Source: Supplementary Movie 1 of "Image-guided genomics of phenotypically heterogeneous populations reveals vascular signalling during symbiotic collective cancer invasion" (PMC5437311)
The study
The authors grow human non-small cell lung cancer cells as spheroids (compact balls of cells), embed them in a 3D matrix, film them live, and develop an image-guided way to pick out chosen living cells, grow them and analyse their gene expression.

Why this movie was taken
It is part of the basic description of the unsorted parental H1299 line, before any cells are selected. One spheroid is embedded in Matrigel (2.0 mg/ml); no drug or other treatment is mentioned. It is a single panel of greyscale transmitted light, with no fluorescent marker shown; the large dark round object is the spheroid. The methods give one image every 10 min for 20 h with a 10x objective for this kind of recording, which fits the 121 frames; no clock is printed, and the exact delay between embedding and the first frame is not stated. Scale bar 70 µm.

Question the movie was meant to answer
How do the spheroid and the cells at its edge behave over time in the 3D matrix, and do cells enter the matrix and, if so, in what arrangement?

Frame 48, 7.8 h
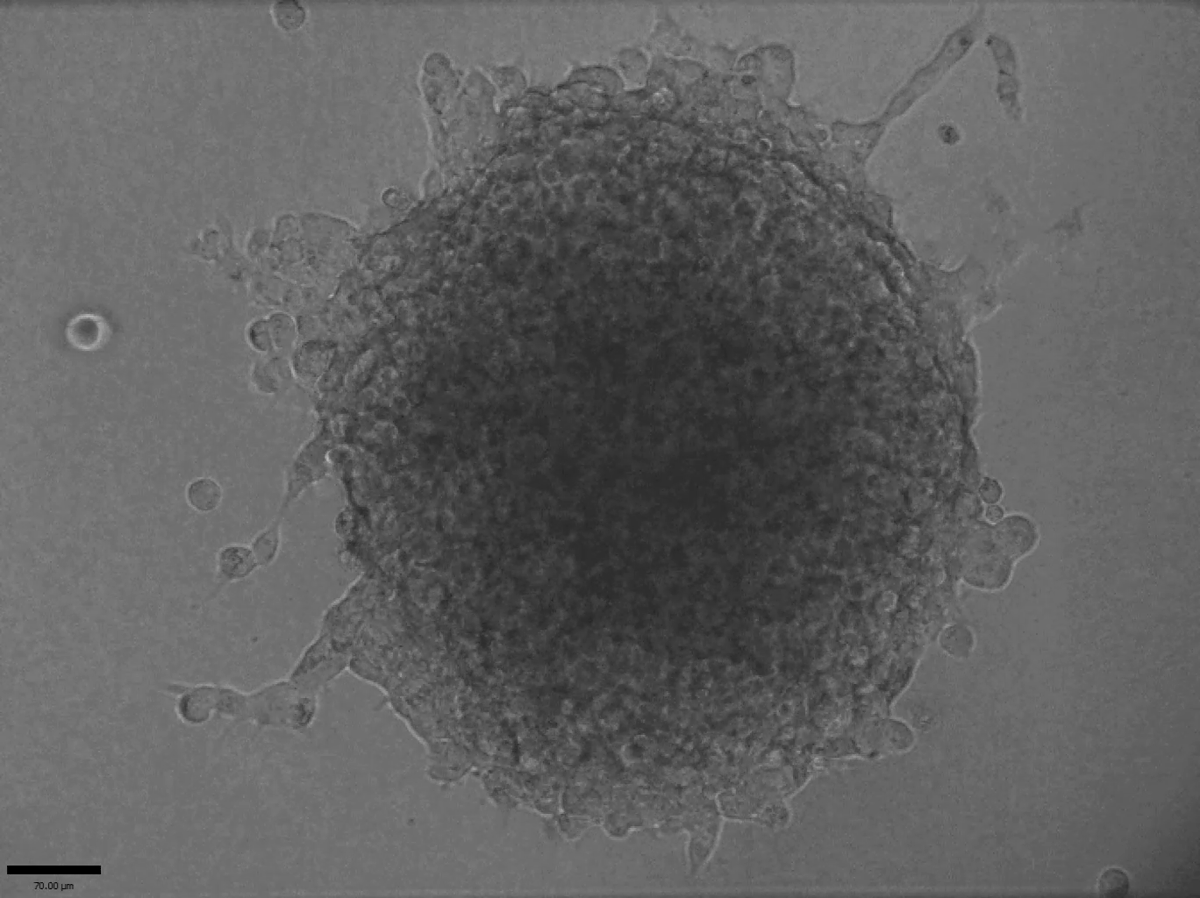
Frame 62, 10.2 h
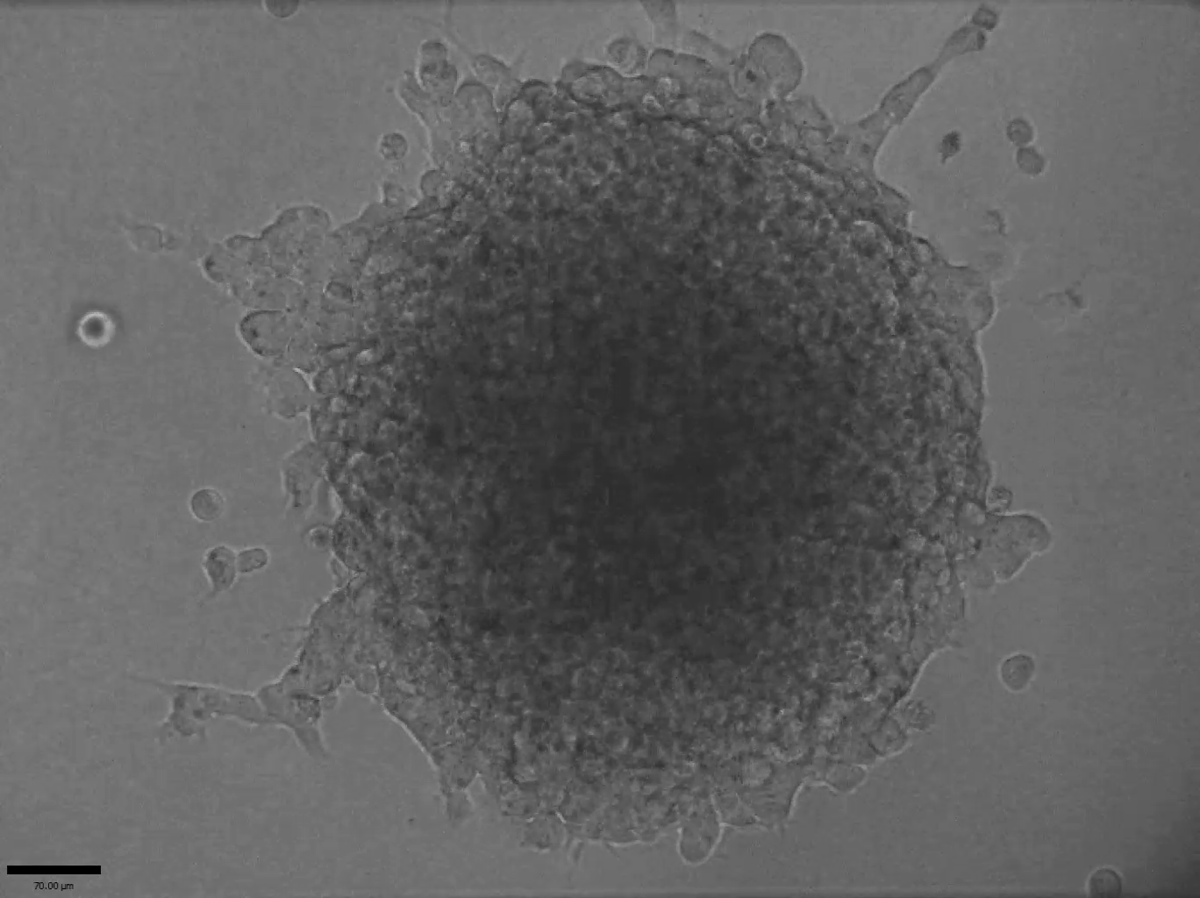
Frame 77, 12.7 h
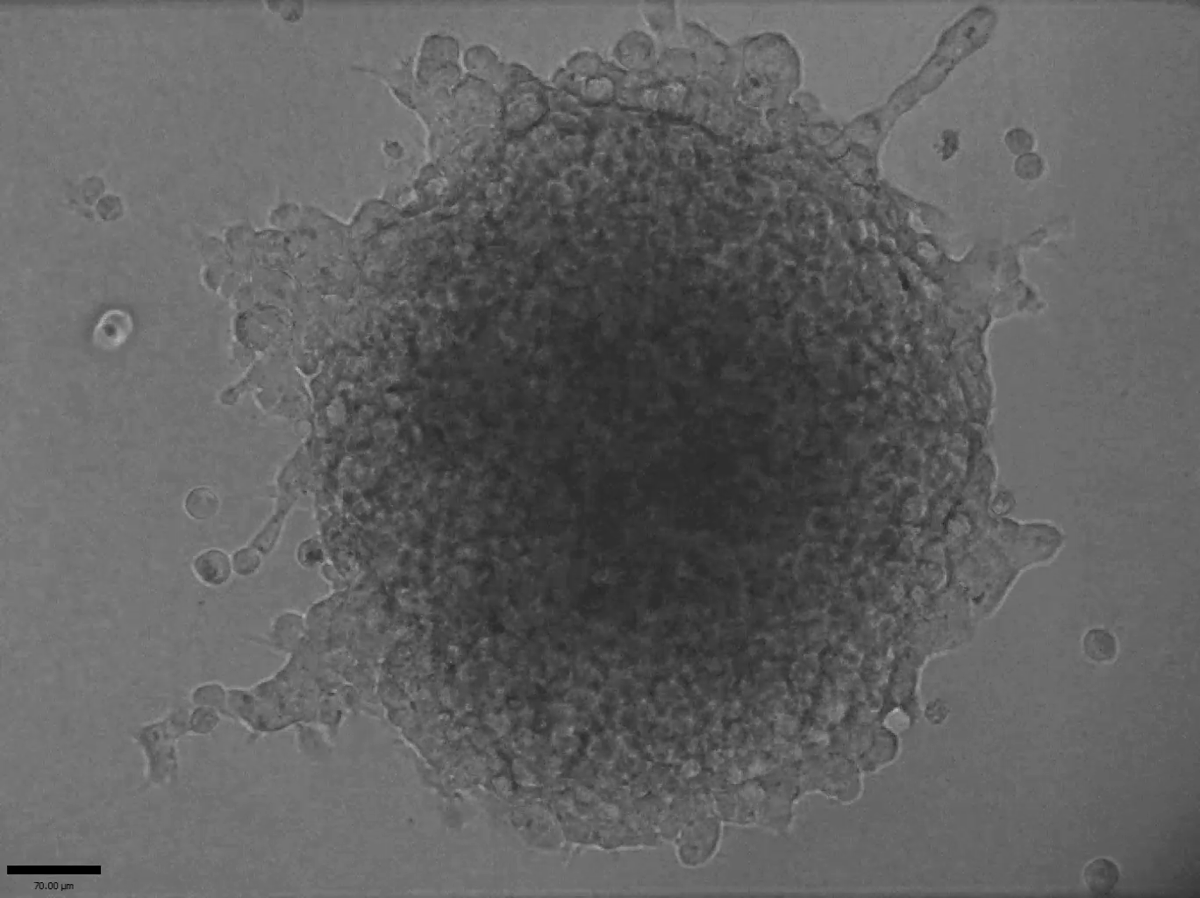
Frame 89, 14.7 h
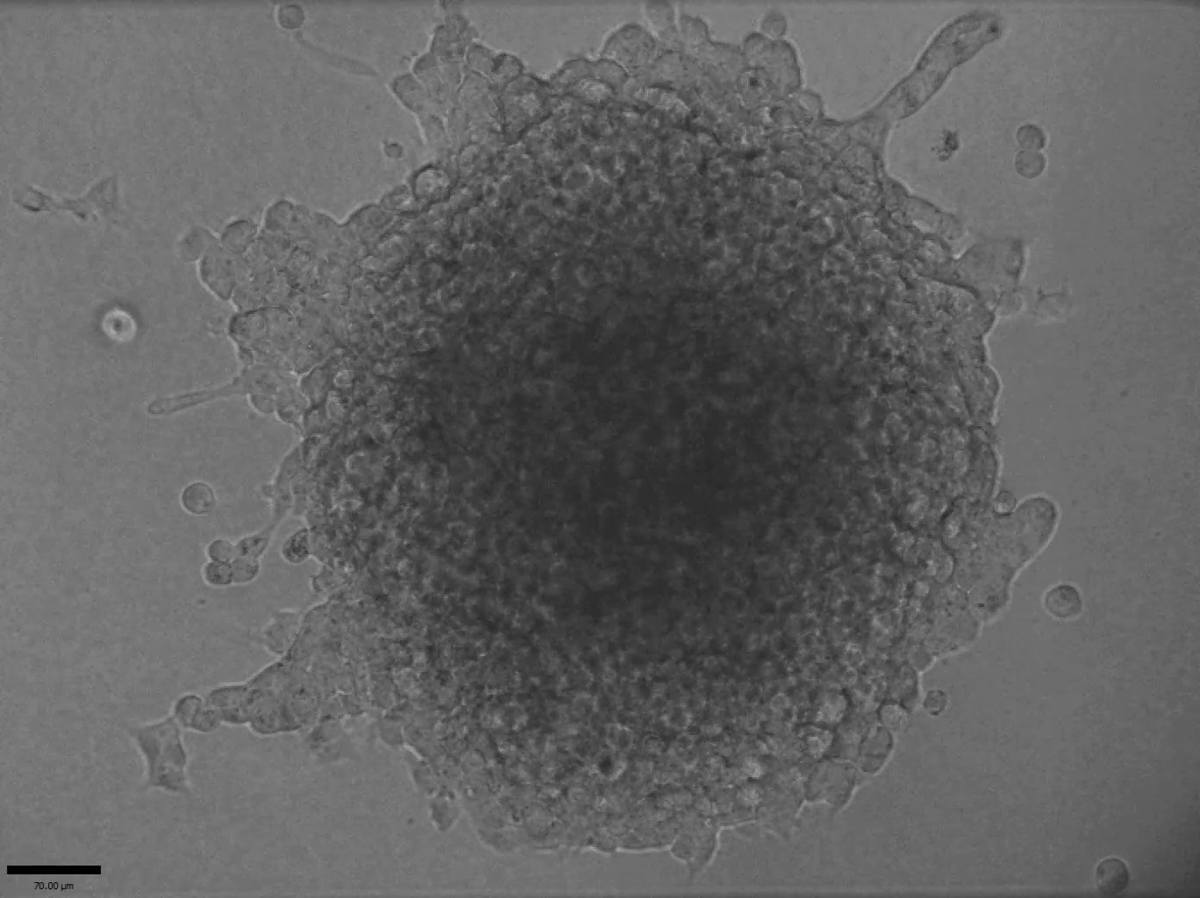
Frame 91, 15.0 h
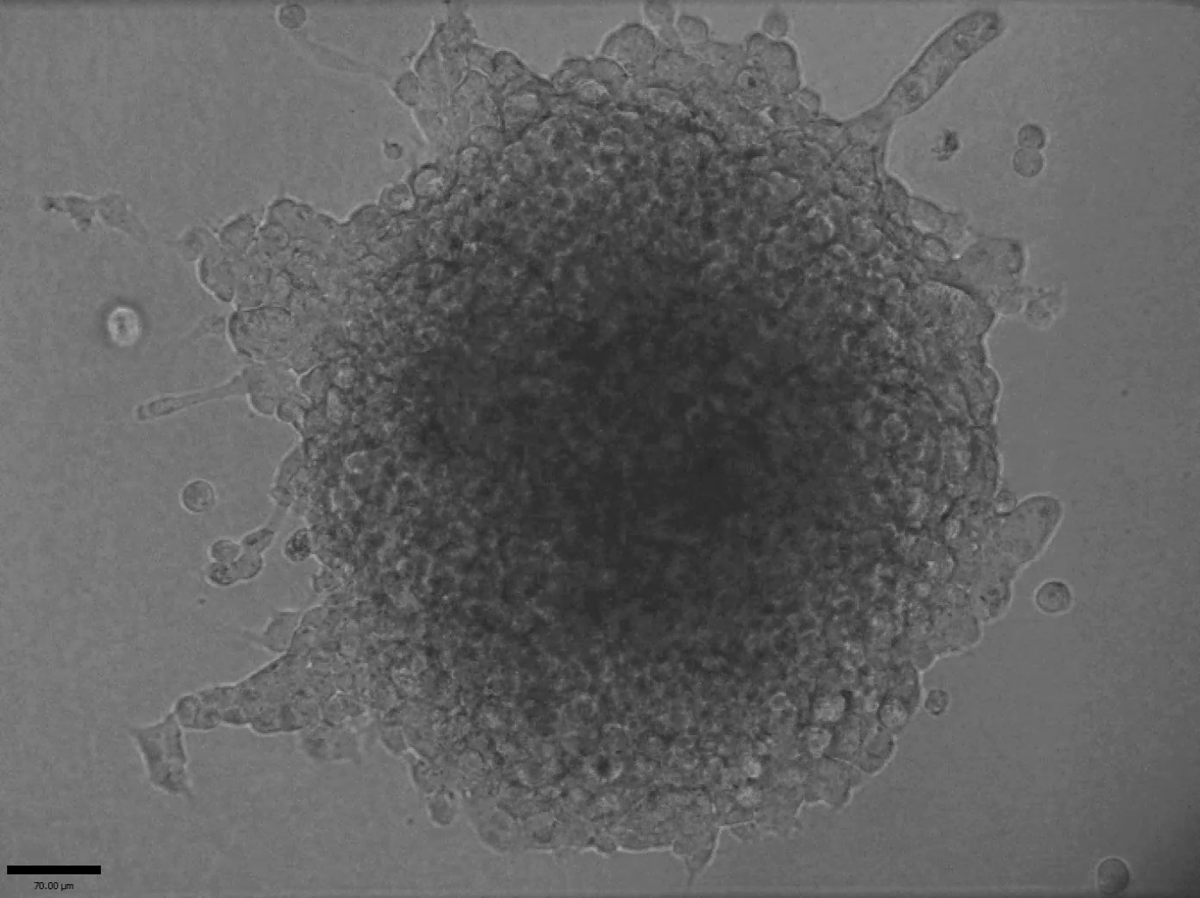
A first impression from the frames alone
A rim cell is pushed out of the notch, then shrinks to a granular, immobile body, as in extrusion of a dying cell. Not in the notes. In the close-ups a small refractile round body sits on the rim from about 7.3 h. It is larger and bulging by 9.0 h, stands clear of the rim and looks granular by 9.7-10.2 h, and is visibly smaller by about 11.3-12.0 h. It then stays almost in place to 20 h and never spreads. Shrinkage, granularity and arrest are known features of apoptosis. That this cell died is inference; loss of focus could also shrink its image. If correct, some cells that exit are extruded and dying rather than invading, so counting detached cells would overstate invasion.

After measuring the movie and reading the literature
One cell leaves the spheroid, fragments and shrinks
In this movie one rounded cell at the edge of a lung-cancer cell ball comes loose, moves about 30 µm into the gel, breaks into lobes, shrinks and stays still, as a dying cell would, and a second edge body looks as if it died too, but no death marker was used.

No death marker, z-stack or actin image exists for this movie, so death can only be inferred and extrusion cannot be tested.

What is seen is clear. In the notch between the two upper-left lobes, a refractile body sits on the rim from at least frame 35 (5.7 h), earlier than first reported. In frames 54-59 (8.8-9.7 h) it comes free and moves about 32 µm, of which 23 µm falls between two consecutive frames, while the image shifts by less than a pixel at the frames tested. Granular pieces trail behind it. It is a sphere of about 19 µm until frame 64, lobed at frame 65 and about 14 µm by frame 72. It then stays within about 3 µm to the end.

The shrinkage survives five thresholds and an independent ring fit. In the same ring fit a round cell on the right stays at 31-34 px over frames 60-92, and one on the left grows from 25-28 to 31-32 px. This speaks against general defocus, yet also warns that apparent size can change by 10-25%, so some of the 28% loss of diameter may be optical. The lobed break-up and the pieces would not follow from focus.

Fragmentation, shrinkage and arrest meet the authors' own morphological criteria for death. I put death at about 80%. Mitosis is the main rival, since the cell is round for about 100 min before two lobes appear, but no second daughter persists. Death after a failed division remains possible.

A further look found a second body at the lower right that swells to a pale sphere in frames 44-46, collapses to a granular clump and is later covered by the rim. So 2 of 6 followed round bodies break up and 4 do not; one of those four moves and rejoins the spheroid. These were chosen by visibility and give no rate. They do not show that counting detached cells overstates invasion, and the paper's invasion plots use area, radius and branch number.

No neighbour squeezing is visible; self-propelled exit or gel recoil fits as well. Three other movies gave no clear repeat, a weak test. The figures and legends viewed do not mark this cell. Shedding of dead cells from treated spheroids and extrusion of dying epithelial cells are known. What remains is a well-resolved but ordinary example.

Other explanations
1) Focus or z-drift of this one body (about 8%). For: single plane; control sizes change by 10-25%. Against: sudden lobed break-up with pieces, crisp remnant, and controls do not shrink.
2) Mitosis with a daughter out of plane (about 7%). For: spherical for about 100 min (frames 55-64), then two lobes. Against: no second cell appears, the remnant (18 px) is under the about 20 px of an equal daughter, no respreading.
3) Mitosis-related death: a subtype of the best explanation, a minority category among leader-cell mitoses in 2D in Fig. 7a. Not excluded.
4) Living cell that moved out by itself or was moved by gel recoil, then died: fits the 23 µm step as well as extrusion does. Only the order and the force differ.
5) Release of a cell-in-cell or vacuolated cell (crescent in frames 42-53): not testable.
6) Identity swap between frames 58 and 59 (about 5%): sizes 27.8 and 24.7 px, nothing left at the old place.

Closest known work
PMC6997397 (passages opened), nearest: PI-positive dead cells detach from the outer layers of HCT116/CAL27 spheroids in time-lapse. Same: dead cells shed from a spheroid surface. Differs: heat or radiation, and a dye; here untreated H1299 in Matrigel, without a dye. PMC4337653 (passages opened): extrusion of dying epithelial cells and basal extrusion in carcinoma; actin ring and caspase shown, absent here. PMC5437311 (source): same line, death scored by morphology. PMC9465044 (not opened, listing only): apoptotic extrusion from MCF10A acini under shear. PMC6109049 (not opened, listing only): H1299 spheroids in collagen. Left as new: only this time-resolved example in an untreated H1299 spheroid.

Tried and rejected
Whole-image drift, general defocus and threshold choice as the sole source of shrinkage: rejected. First control tracks began at wrong positions and were discarded, and control segmentation of the left round cell and gradient segmentation were unstable; the ring fit replaces them. Diameters after about frame 110 in a check are contaminated by the rim. A granular cell at the left rim (frames 58-121) does not detach or visibly shrink and is not among the six. Upper-right dark debris, the bright floating body, chain cells and the body at the lower-right image corner were excluded from the six. My earlier statement that no other break-up occurs in the main movie was wrong: a check showed the lower-right body. Leader-movie round cells stay bright or merge back; detached H1792 cells stay motile.

